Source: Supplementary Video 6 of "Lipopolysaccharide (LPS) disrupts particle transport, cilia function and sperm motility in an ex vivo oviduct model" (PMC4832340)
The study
The authors cut pieces of ampulla (the middle region of the oviduct) from slaughterhouse cow tracts in diestrus. They expose them to lipopolysaccharide (LPS, a bacterial endotoxin) or plain HEPES buffer, and examine bound sperm motility, particle transport, cilia beating and gene expression.

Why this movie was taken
It belongs to a complementary set of particle transport experiments (Videos 5 and 6; three areas from two animals) on the orientation of tubal flow. An ampulla piece is opened lengthwise and pinned flat, and 2.8 µm Dynabeads are added; these particles are what is tracked. Single greyscale light-microscopy view, no fluorescence. Printed labels mark the uterine end (top) and ovarian end (bottom). The standard particle protocol was 37 °C and 12 frames per second for 10 s; whether this 59-frame file plays at that rate is not stated, and there is no scale bar. Whether this sample received LPS is not stated.

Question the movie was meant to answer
Do the particles move over the tissue surface, and if so, how is their movement oriented relative to the two labelled ends?

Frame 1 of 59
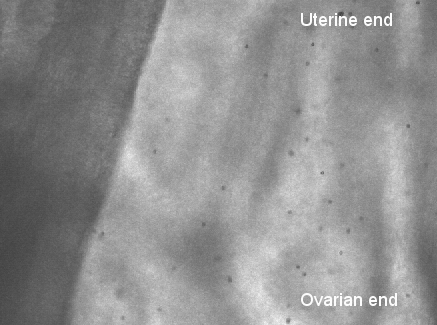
The tissue is the mucosa of a cow's ampulla, opened and pinned so that its inner surface faces the bath. Its epithelium mixes ciliated and secretory cells over a folded, vascular connective-tissue core. In work on mammalian oviducts, ciliated cells beat in coordinated waves, with an effective stroke generally biased toward the uterus. Together with muscle contraction and secreted fluid, this helps carry the cumulus-oocyte complex and embryo down the tube. Opening the tube removes the confined lumen and pinning limits muscular pumping, so sustained, directed bead movement here would point mainly to cilia.

The 2.8 µm beads are passive tracers, too large for diffusion to carry them far in seconds. The experiment asks whether the epithelium moves them, and toward which end. LPS could alter this transport, but this sample's treatment is not stated.

At this moment the mucosa forms broad ridges and grooves, probably primary folds, several running roughly between the two labelled ends. Dozens of dark beads lie scattered over it, some sharp and others blurred, so they probably sit at different heights above the uneven surface. They are mostly single, with no obvious pile-up at either end. Individual cilia are not resolved, and one frame cannot show whether they are beating or whether the beads are drifting or stuck.

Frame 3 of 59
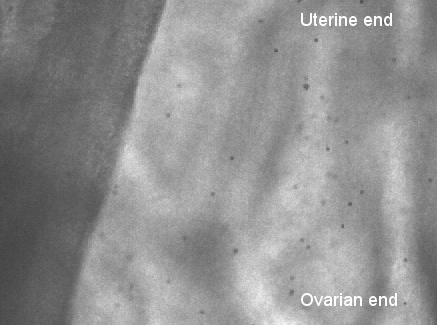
The mucosa's surface fluid is flowing toward the uterus, probably driven by the coordinated effective strokes of ciliated cells. The beads I can follow from frame to frame all advance uterus-ward by several of their own diameters each frame, while the folds and tissue edge stay put. That rules out stage drift, and muscle contraction is unlikely to be carrying the beads.

Two neighbouring beads near the ovarian end keep almost the same spacing as they travel, as expected if smooth flow carries them together. Beads beside the oblique tissue edge slant along it and seem to move faster; those between the more upright folds move straighter. This suggests that local fold shape, cilia orientation or bead height shapes the flow, although all of it shares one overall direction.

Cilia are still unresolved, so residual bath flow from adding the beads cannot be excluded over three frames. Sustained motion at this pace would favour cilia.

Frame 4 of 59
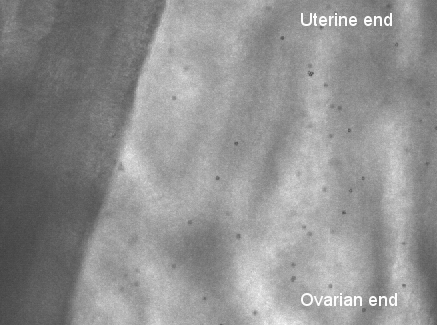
The ciliated mucosa keeps fluid moving steadily toward the uterus. Every bead I can match advances that way, by a little under three bead diameters over the central folds and about four beside the oblique tissue edge, and none stalls or reverses. New beads enter from the ovarian side, so the stream continues beyond this patch.

Pace varies by region: slowest over the central folds, somewhat faster on both flanks, and fastest beside the oblique tissue edge. Paths also lean slightly inward in places, with beads by the far-side ridge near the ovarian end angling toward the middle. Blurred and sharp beads in the same neighbourhood move almost equally. This suggests a moving fluid layer rather than single beads being pushed by cilia tips, and makes bead height a weaker explanation for the speed differences than local fold shape or cilia orientation. Close neighbours, including a small cluster, keep their spacing.

Taking bead size as a rough ruler, each central step is about 8 µm, or near 90 µm/s if the file runs at 12 frames per second; blur widens the beads, so the true speed could be higher. Residual bath flow is still not excluded.

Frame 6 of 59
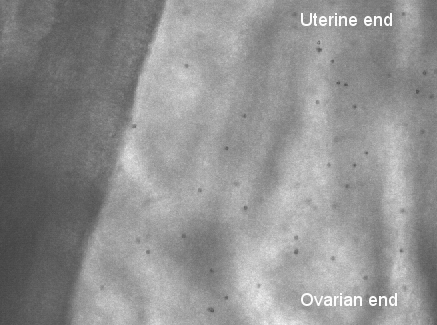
The ciliated mucosa keeps its surface fluid moving toward the uterus. All the beads I can follow still advance that way, and closely spaced pairs and the small cluster travel together, so neighbouring patches of epithelium appear to feed one continuous stream. A bead beside the oblique tissue edge takes the longest steps and follows that margin without sticking.

The second step is shorter than the first over the central folds, by roughly a fifth. Beads on both flanks lose only about a tenth, and those closest to the oblique edge hardly slow. Uneven frame timing would shorten every step in the same proportion, so it cannot account for the difference between lanes. Varying ciliary drive or a passing pulse in the fluid could cause it, but two steps cannot tell which.

Beads near the oblique edge lean inward one way and those on the far flank the other, so the flanking streams converge slightly toward the uterine end. Fold shape or cilia orientation could guide this, and residual bath flow could still contribute.

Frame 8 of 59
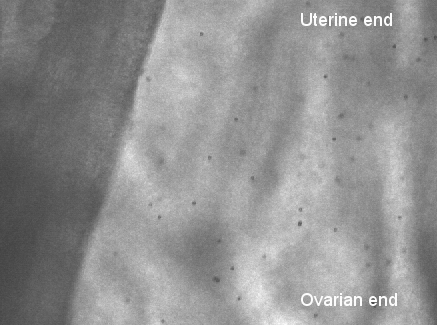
The mucosa now drives a nearly steady stream toward the uterus. The bead pair over the central folds advances by almost equal amounts in both steps, and most beads elsewhere also hold their pace. The central stream is back at full pace, so the slowing I noted earlier was brief. The gradient across the tissue does persist: the bead beside the oblique edge covers about 1.7 times the distance of the central pair, pointing to a stable local difference in ciliary drive or flow geometry.

In the groove beside the central fold, two beads blur while a neighbour sharpens as they travel. They are probably changing height as the flow follows the folded surface, and they keep a similar pace while doing so.

I described both flanks as converging, but the far-flank beads now run almost straight; the inward lean is clear mainly near the oblique edge. Such steady flow fits coordinated cilia, though so short a stretch still cannot exclude residual bath flow.

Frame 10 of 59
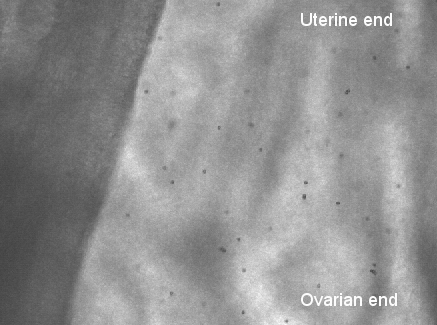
The mucosa holds the uterus-ward stream in stable lanes. A second bead now runs beside the oblique tissue edge in almost the same track as the earlier one. It also outpaces the central pair by about half again, so the speed belongs to that place, not to a particular bead. Higher ciliary drive or the geometry of the margin could set it.

Between the central and far-side folds, a sharp bead blurs on reaching the spot where the bead ahead was blurred, while that leader comes into focus. Fluid could be rising or sinking there over the folds, though two beads cannot show that place sets their height.

A tight cluster near the ovarian end on the far flank travels uterus-ward together without catching on the epithelium. The second step is longer in every lane, by about a sixth in the centre and about a tenth on the flanks and margin, a spread small enough that uneven frame timing could explain most of it. Persistent local lanes fit cilia, although bath flow shaped by the same relief could also produce them.

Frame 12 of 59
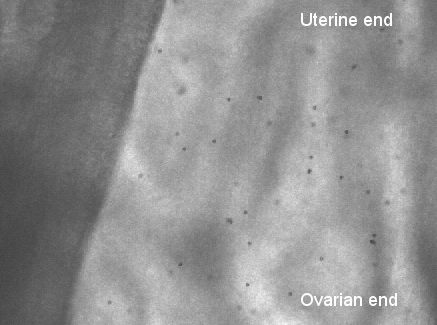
The mucosa still moves its surface fluid toward the uterus, but the central stream dips for one frame and regains its pace. Between frames 10 and 11, beads over the central folds shorten their step by about a fifth and those in the neighbouring grooves and the far-flank cluster by about a seventh; all recover in the next step, the centre by about a quarter. Beads beside the oblique edge lose about a tenth and regain about half that. Uneven frame timing would scale every step alike, so it cannot fully explain a change that is deepest in the slowest lane.

Local variation in ciliary drive, or a weak pulse in the fluid, could produce such waxing and waning of flow. The central stream also dipped two and five frames earlier, so a rhythm is possible, but three dips are too few to establish one. The edge lane stays fastest, about 1.6 times the central pair over the interval.

Between the central folds, one bead clump sharpens while a bead trailing beside it blurs. Their tracks lie side by side, so height probably varies between adjacent streamlines. Bath flow remains possible.

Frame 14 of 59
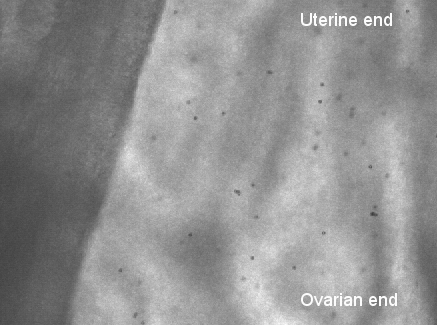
The central stream slows again, so its flow waxes and wanes while the mucosa still drives fluid toward the uterus. Beads over the central folds, in the neighbouring grooves and in the far-flank cluster shorten their second step by roughly a sixth, undoing much of the last quickening. The two beads beside the oblique edge lose only about a tenth or less and still cover about 1.7 times the central distance. Uneven frame timing could explain part of this shared slowing, but not the contrast between lanes. Shifting coordination among ciliary patches, or a fluid pulse, could. The recent dips have come two or three frames apart, which hints at a rhythm barely slower than the frames can resolve.

Over one central fold, a trailing bead sharpens as it leaves a stretch where it had been blurred, and the two beads behind blur as they approach that stretch. Height may follow the relief locally there, although neighbouring streamlines have differed. The flow neither reverses nor dies away, but bath flow remains possible.

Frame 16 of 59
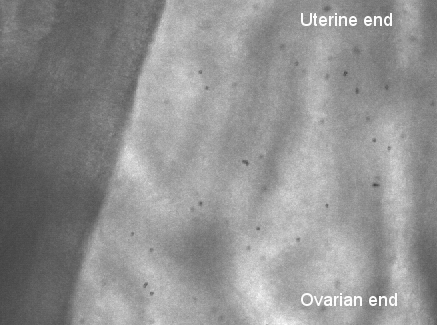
The mucosa keeps its fluid moving toward the uterus, and the central stream rebounds before easing once more. From frame 14 to 15, beads over the central folds lengthen their step by about a third, ending the last dip; the next step is shorter by roughly a sixth there and by about an eighth on the far flank. Close to the oblique margin on the ovarian side, the leading bead and an incoming pair behind it take two almost equal steps. As before, uneven frame timing cannot produce that contrast. Because pace returns after every dip, the drive is fluctuating rather than failing; a fluid pulse that barely reaches the margin, or ciliary beating sampled too slowly, could do this.

Near the uterine end, the central pair blurs over its fold while beads in the neighbouring groove sharpen, so adjacent streamlines seem to change height in opposite senses.

No bead I can follow stalls or turns back. Sustained transport favours cilia, but bath flow is not excluded.

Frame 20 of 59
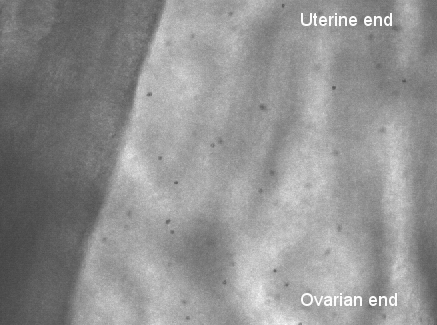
The mucosa still drives fluid toward the uterus, but the central and far-side streams falter for one frame and recover. From frame 18 to 19, beads over the central folds and grooves cover only about 70% of their previous step, and far-flank beads about 80%, then regain full pace in the next. Beads near the oblique margin lose only about a sixteenth, so uneven timing alone does not explain the dip.

This is the deepest dip so far in a series: the central stream has slackened at intervals of two or three frames since early in the movie. Because each dip reaches widely separated beads together, it looks less like separate ciliary patches losing coordination than a shared oscillation of the fluid. It could also reflect the ciliary beat cycle sampled too slowly to resolve; that is a guess.

One central bead blurs almost from sight while its sharper neighbours keep the same pace, so height matters little to speed here. No bead I can follow sticks or reverses. Continued transport favours cilia, with bath flow still possible.

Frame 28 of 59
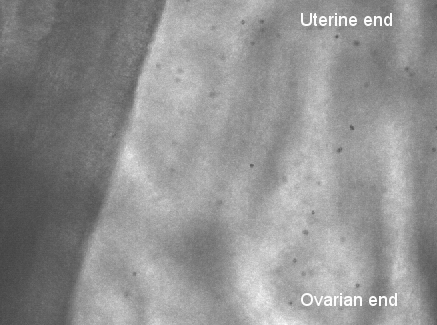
The ciliated mucosa keeps clearing beads toward the uterus, and its central stream falters repeatedly without stopping. Central beads travel somewhat over 20 bead diameters during the interval. Their step shrinks by about a quarter between frames 21 and 22 and by a third between 23 and 24, with a fainter dip between 25 and 26, recovering each time in the next frame. Beads over the far-side folds dip similarly, while those nearest the oblique margin lose only about a tenth.

The dips now follow one another every two or three frames, about 2.5 on average, over three successive cycles here. That is a rhythm of about 4.7 Hz if playback is 12 frames per second, or a faster one folded down by the slow sampling. It could be a fluid oscillation or undersampled ciliary beating.

Beads in the margin lane do not travel at one pace. They lengthen their steps from the ovarian end to the middle of the margin, then shorten them toward the uterine end, so drive or channel shape changes along that edge. The middle stretch has largely emptied by frame 28 as beads moved on and few replaced them; the epithelium there did not visibly trap them. Flow without net decay strengthens the case for cilia, though a sustained bath current remains possible.

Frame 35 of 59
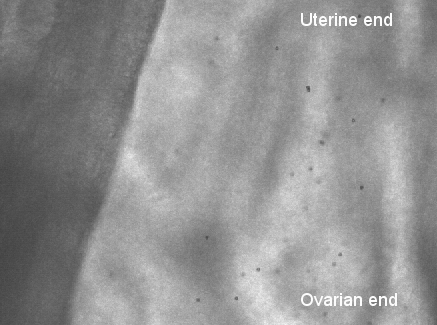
The mucosa's uterus-ward stream keeps a recurring pulse. Beads in file over the central folds shorten their steps together between frames 28 and 29, 31 and 32, and 33 and 34, by about a fifth, an eighth and just over a quarter, then recover. The spacing of three and two frames continues the rhythm of about 2.5 frames per cycle, near 4.7 Hz if playback is 12 frames per second. At that frame rate any true rhythm above 6 Hz would be folded to a lower one, and reported oviduct beat frequencies lie anywhere below 25 Hz (PMC4538602), so this cannot be read as a beat frequency.

Cilia normally beat in phase-shifted waves, so a dip shared across separate folds suggests a common fluid oscillation more than patches faltering. The far flank dips with the centre in the first and last of these, but beads near the oblique margin slow much less, which timing alone would not explain.

A blurred clump sharpens as it crosses the central folds, again implying a height change. Mean pace has not decayed, which favours ciliary drive over fading bath flow.

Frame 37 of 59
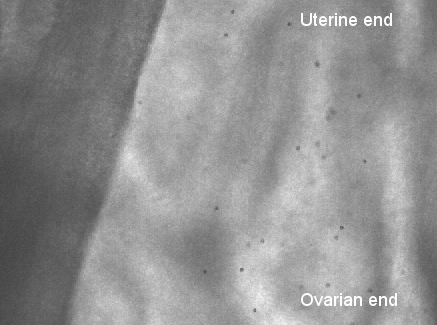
The mucosa keeps its surface fluid moving steadily toward the uterus, with only a shallow dip in this interval. Beads over the central folds take a step about an eighth shorter than the last between frames 35 and 36, then regain most of it; those nearer the oblique margin and on the far flank change by even less. The dip falls where a rhythm of about 2.5 frames would place it, two frames after the previous one. When the low point straddles two steps it should look shallow, as it does here.

Speed rises gradually toward the margin: a faint bead partway there covers about a third more than the central clump, with those between intermediate. The lanes I described thus look more like one smooth gradient, as expected if fluid layers drag on one another above unevenly driving cilia.

Over the central folds, a sharp bead blurs while its neighbour sharpens, and a close pair swaps focus similarly. Adjacent streamlines probably rise and sink differently over the relief. No bead I can follow sticks, though two fade from focus near the uterine end.

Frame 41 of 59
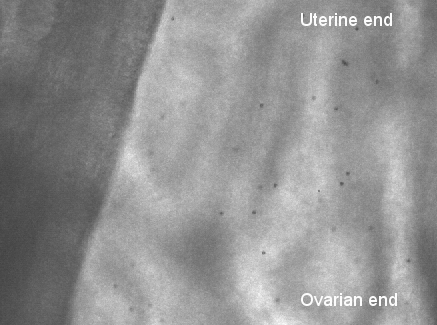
The mucosa's uterus-ward stream dips again on the 2.5-frame rhythm. Between frames 38 and 39, beads over the central folds and the close pair beyond them shorten their step by about a sixth and far-flank beads by about a tenth, then regain full pace in the next frame and hold it to frame 41. The dip comes three frames after the last shallow one, as that alternating spacing of two and three frames requires.

Beads beside the oblique margin slow by only about a sixteenth. Irregular frame timing would cut every lane by the same fraction, so a fluid oscillation, or ciliary beating sampled too slowly, remains plausible. The folds stay still through the dip, so the tissue itself is not being shaken.

Along the groove beside the central folds, a leading bead sharpens while its follower blurs in the stretch the leader has left, so beads probably change height there as they pass. Fresh beads enter near the margin from the ovarian side, so the stream resupplies that lane. None that I can follow sticks or reverses.

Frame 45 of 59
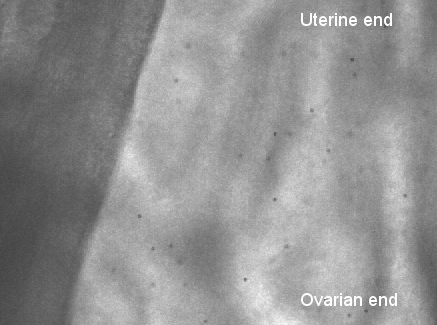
The mucosa keeps its fluid moving toward the uterus, and its central stream dips twice in quick succession. Beads in file over the central folds and one of the close pair shorten their step by nearly a fifth between frames 41 and 42, rebound by about a third, and shorten it again by about a quarter between 43 and 44 before largely recovering. Dips three frames and then two frames apart are what a cycle of about 2.5 frames gives when it is sampled in whole frames, so the pulse looks regular here. Whether it is a fluid oscillation or undersampled ciliary beating remains a guess.

Far-flank beads lose only about a tenth in each dip, and beads near the oblique margin about a twentieth, so frame timing alone still fits poorly. The far-flank bead also covers about a fifth more than the central ones, so speed rises on both sides of the centre, not just toward the margin.

Beside the central folds, two neighbours swap focus while keeping pace, so adjacent streamlines probably change height differently. Fresh beads enter from the ovarian side, and none I can follow sticks or reverses.

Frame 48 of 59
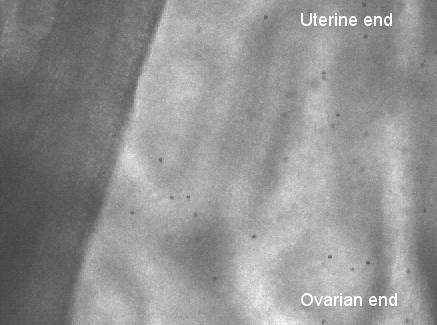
The ciliated mucosa still drives its fluid toward the uterus, and the central stream keeps its pulse. Between frames 46 and 47, beads over the central folds and in their groove shorten their step by about a sixth, then recover fully in the next. That dip comes three frames after the last, which had followed its own predecessor by two, so the alternation expected of a cycle near 2.5 frames continues.

Two beads near the oblique margin barely register the dip, a close pair slightly farther in slows by about a tenth, and a blurred far-flank bead also slows little. This graded response again argues against frame timing alone. It probably reflects local ciliary drive, flow geometry or distance from the source of a shared fluctuation.

The bead nearest the margin sharpens as it advances while central ones blur, without losing pace. None I can follow sticks or reverses.

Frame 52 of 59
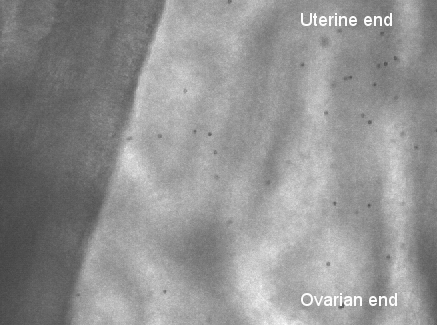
The ciliated mucosa keeps its fluid moving toward the uterus, and the central stream dips once and then runs unusually evenly. Beads over the central folds and neighbouring grooves shorten their step by nearly a fifth between frames 48 and 49, two frames after the previous dip, as the 2.5-frame rhythm requires. The next dip, due near frame 51, does not come: central steps stay steady to frame 52. The pulse therefore fades here while the transport does not, so the two need not share a cause.

Beads on the far flank and nearest the oblique margin lose only about a tenth in the dip, and outrun the central beads by roughly a fifth and about 1.6-fold respectively. Frame timing alone therefore still fits poorly, and the slow centre probably reflects ciliary drive or fold geometry.

In the groove beside the central folds, a sharp leader blurs where its followers then sharpen in nearly the same track, so place alone does not set height. Fresh beads enter from the ovarian side, and none I can follow sticks or reverses.

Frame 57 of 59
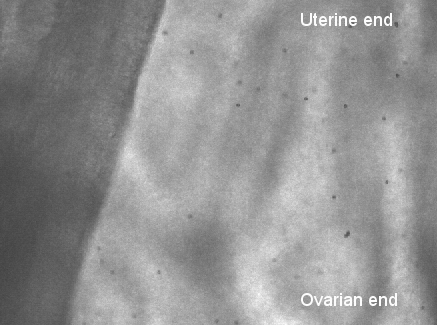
The ciliated mucosa keeps its fluid moving toward the uterus, and the central pulse returns only weakly. Beads over the central folds shorten their step by about an eighth between frames 52 and 53 and by less than a tenth between 55 and 56, with full-length steps between. Dips three frames apart are still compatible with a cycle near 2.5 frames, but after the quiet spell they are shallow and their timing has slipped. The fluctuation thus varies in strength, and sampled this slowly it gives no ciliary beat frequency.

The speed gradient is sturdier. Pace rises stepwise from the centre through several intermediate beads to roughly 1.6-fold beside the oblique margin, whereas the far-flank bead leads the centre by only about an eighth here. A clump of joined beads keeps nearly constant spacing behind the single bead ahead, as expected of cargo carried by fluid.

Fresh beads still enter from the ovarian side, and none I can follow sticks or reverses. Sustained flow favours cilia, although their beating remains unseen and bath current is not excluded.

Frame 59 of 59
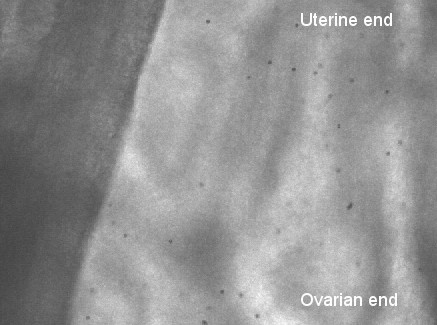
The ciliated mucosa is still carrying fluid toward the uterus as the movie ends. The central beads lengthen their last step by about an eighth after a slightly short one, a weak trace of the earlier pulse. Beads nearer the margin lengthen theirs slightly less, and the one closest to it still moves about 1.6 times as far as the centre.

Between the central folds and the margin, a blurred bead sharpens while its sharp neighbour fades, both keeping similar pace, so fluid probably changes height differently along adjacent streamlines.

So the beads do move over the tissue, all those I could follow going from the ovarian toward the uterine end, still at a little under three bead diameters per frame in the centre. Stable lanes and undiminished pace favour coordinated ciliary beating as the drive. Cilia were never resolved, however, so a sustained bath current is not excluded. With this sample's treatment unstated, the movie says nothing about LPS.

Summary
The ampulla's mucosa carries ciliated and secretory cells over a folded core. In other mammalian oviducts, ciliary strokes are aligned along the tube and carry oocytes toward the uterus (PMC9680496). Here the opened, pinned mucosa lies under fluid that streams uterus-ward from the first tracked steps (frames 1 to 3) to frame 59, about 5 s if playback is 12 frames per second. The folds and tissue edge stay still, so neither stage drift nor visible muscle contraction carries the beads.

Central beads advance a little under three bead diameters per frame, roughly 90 µm/s using bead size as a rough ruler. Beads beside the oblique margin travel about 1.3 to 1.6 times as far, picking up pace from the ovarian end to mid-margin and easing toward the uterine end. On top of this steady stream, the central flow slackens and recovers about every 2.5 frames until frame 49, most deeply between frames 18 and 19; the pulse then weakens. Fresh beads keep arriving from the ovarian side, and mean pace does not decay. Ciliary drive is the probable cause, but cilia are never resolved.

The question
Yes, the particles move over the tissue. Every bead I could follow between neighbouring frames travelled from the ovarian toward the uterine end, and none stuck or reversed. Paths slant along the oblique margin and run straighter over the upright folds. The movie answers movement and orientation clearly for this area: frames 1 to 4 establish the direction, and frames 20, 28, 41 and 57 to 59 show that it persists. The companion area in Video 5 also carries its beads uterus-ward. The cause is answered only partly, because beating was not seen and a sustained bath current is not excluded. A later bovine study with the same size of bead mixed the buffer by pipette and let it settle for one minute before recording (PMC6659645); whether that was done here is not stated. Two areas cannot show how general this is among animals, and the unstated treatment prevents any conclusion about LPS.

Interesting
1. Flow is slowest over the central folds and faster on both sides, most of all beside the oblique margin. This could reflect uneven ciliary drive or fold geometry. I am confident of the gradient, including a far-flank lead of about a tenth to a quarter, and unsure of cause. High-speed imaging of ciliary beating along with bead tracking, then staining for ciliated cells in the same area, would test it.

2. The stream pulses about every 2.5 frames, together across separate folds, by about 10% in the centre but only 2 to 4% at the margin. At 12 frames per second that is about 4.7 Hz, or a faster rhythm folded down by slow sampling. A shared fluid oscillation or undersampled ciliary beating could cause it; unequal lanes argue against frame timing alone, and the still folds against shaking of the tissue. I am confident of the rhythm up to frame 49 and unsure of its source; no significant rhythm was found in Video 5. Recording at over 100 frames per second with frame timestamps, and comparing tissue whose cilia have been stopped, would separate timing, cilia and bath flow.

3. Neighbouring beads sharpen and blur in opposite senses while keeping pace, so adjacent streamlines probably rise and sink differently; position over the folds explains little of when a bead is sharp. Such motion could mix fluid or bring cargo toward the epithelium. I am moderately confident of height changes and unsure of function. Three-dimensional bead tracking with a surface map would test it.

